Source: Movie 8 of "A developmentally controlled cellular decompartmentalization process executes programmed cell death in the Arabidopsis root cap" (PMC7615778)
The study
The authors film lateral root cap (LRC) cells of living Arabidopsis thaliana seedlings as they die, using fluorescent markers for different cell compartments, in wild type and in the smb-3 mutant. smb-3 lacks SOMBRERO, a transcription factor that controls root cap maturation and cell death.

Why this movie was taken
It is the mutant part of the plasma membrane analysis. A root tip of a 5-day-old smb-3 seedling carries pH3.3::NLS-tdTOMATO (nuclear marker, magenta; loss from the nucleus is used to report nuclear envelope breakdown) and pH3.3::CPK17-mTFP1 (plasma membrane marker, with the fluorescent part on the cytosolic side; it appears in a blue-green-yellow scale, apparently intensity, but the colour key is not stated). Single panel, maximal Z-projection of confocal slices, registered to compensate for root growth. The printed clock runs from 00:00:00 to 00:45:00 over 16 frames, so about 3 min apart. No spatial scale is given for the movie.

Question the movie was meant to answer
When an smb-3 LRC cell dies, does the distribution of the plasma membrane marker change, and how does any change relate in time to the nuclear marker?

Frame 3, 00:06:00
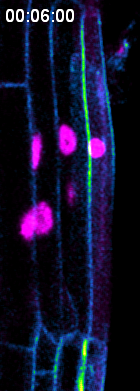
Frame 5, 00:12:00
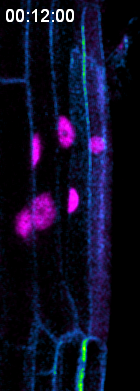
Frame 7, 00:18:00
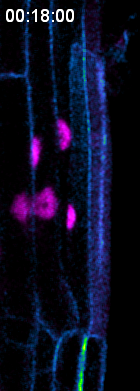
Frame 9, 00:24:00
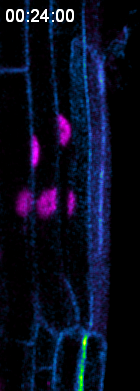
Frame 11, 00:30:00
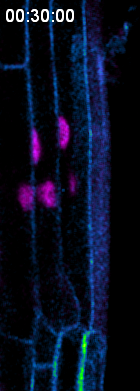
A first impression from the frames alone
CPK17 haze and strand are seen only where another cell overlaps; above the dome the corpse has tdTOMATO but little CPK17. Seen: from about 6 min diffuse tdTOMATO runs up the outer strip past the domed CPK17 edge to the top of the field. The strip above the dome stays nearly free of CPK17 haze, and the bright lengthwise CPK17 band starts at the dome's outer shoulder (clearest at 18-27 min). Inference: either freed CPK17 does not spread through the whole corpse as tdTOMATO does, because it stays bound to remnants or is degraded, or much of the apparent internal strand is the outer flank of the overlapping living cell. The second reading would weaken the notes' strand interpretation and the CPK17 timing. The tdTOMATO in the band still argues for some corpse cytoplasm there.

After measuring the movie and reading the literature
Marker "step" comes from an overlapping neighbour cell
In one filmed dying root-cap cell, the freed membrane marker only seems to stop partway up because a second labelled cell appears to be flattened onto it in the projection; the paper's own figure of the same cell, up to 15 minutes, shows the marker reaching the top.

The test that would settle this, reslicing the original stack by depth, cannot be run here, and only one smb-3 cell with this marker was filmed. Within those limits, the apparent gap in CPK17 is best read as projection overlap.

In a dying lateral root cap cell, tdTOMATO fills the outer strip while CPK17 haze drops above a domed outline, and a lengthwise band starts at the dome's shoulder. The step is real in the pixels. CPK17 rises at the dome in 11 of 11 frames that show it and 0 of 2 earlier frames, with no consistent tdTOMATO step. But the wording is too strong. CPK17 above the dome is 20-25 units at 9-15 min against almost zero outside the root, and its ratio to tdTOMATO is close to that at the rootward end. Only from 18 min do the two ends diverge. The tdTOMATO at the very top lies beyond the cell's end wall and was there earlier.

Of the reader's two explanations, overlap fits better. The haze inside the dome continues across the midline, where there is almost no tdTOMATO. By frames 14-16 one outlined cell with its own nucleus runs from the dome to the outer edge. Fig. 3C shows the same cell over frames 1-6: none of 6 panels has the dome or the band, and haze reaches the end wall in the last two. That it uses fewer slices is inferred.

Several measurements do not fit neatly. The band is about twice as rich in tdTOMATO as the strip beside it, lies a few pixels inside the outer edge along most of its length, and does not brighten with the domed cell's nucleus. The step and dome move together, but mostly through shared drift. So corpse material probably contributes to the band. Fig. 3C ends at 15 min, before the band peaks.

A brief real delay adds to the picture: outer-membrane CPK17 is lost first at the rootward end and last at the shootward end, as Fig. 3C also shows, and the text calls shedding delayed and gradual. The one wild-type corpse measured in Movie 4 shows no step.

The claim that freed CPK17 fails to reach the shootward corpse is not supported up to 15 min and untested later. The caution about Movie 8's strand is supported for most of its CPK17, about 75%. It does not overturn the paper's timing as illustrated in Fig. 3C. Superposition in projections is a known hazard (PMC5499208, PMC12967522), so little here is new.

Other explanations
A. Freed CPK17 stays bound or is degraded, so lastingly fails to fill the shootward corpse (about 5%). For: low C above the dome; C/T of 0.40-0.84 there against 1.8-2.0 rootward at frames 7-9. Against: Fig. 3C panels 5-6; similar C/T at frames 4-6. After 15 min only the projection exists, so not excluded then.
B. A real, brief delay: membrane loss runs rootward to shootward (about 75% as an added contribution at 6-15 min; n=1 cell). For: outer-membrane C at y220-260 is 24 by frame 3, while y20-40 is 158/112/92/50/30 at frames 3-7; Fig. 3C shows the same order. Against as sole cause: the step sits at the dome and the haze crosses the midline.
C. Band is a strand of corpse cytoplasm, or a second corpse. About 20% for most of its CPK17; about 60% that corpse material supplies its tdTOMATO. For: the T excess and the position inside the edge. Against: no band in Fig. 3C panels 4-6, although it is present in movie frames 4-6.
D. Display clipping exaggerates the low CPK17 (about 60% as a contribution). 7-42% of pixels above the dome are near zero.

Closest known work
PMC7615778 (opened): nearest. The same cell without the overlap (Fig. 3C), showing haze reaching the top; it does not comment on the movie's dome or band. PMC5499208 (opened): maximum projection creates artefacts and possibly misleading interpretation; same kind of problem, other samples. PMC12967522 (opened): structures distinct in 3D appear superimposed in maximum projections (yeast); same mechanism, other organism. PMC10980337 (opened): commentary; says smb-3 steps are impaired or delayed; the passages read say nothing on overlap. Left as new: only a caution about reading Movie 8.

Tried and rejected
Colour-table bleed as the source of the band's red: LUT red is about 5 at C about 100, band T is 45-59 at frames 4-9; rejected. Tracking step against dome: consistent in position, but the correlation is mainly shared drift. A control for other steps further down the strip was not clean (7-56 units), probably because the bright midline enters the fixed box; so the step finder alone is not specific. Automatic midline tracking sometimes locked onto the band; replaced by fixed boxes. The first above-dome box included tissue beyond the end wall; redone from y20. Fig. 3C could be judged only by eye.

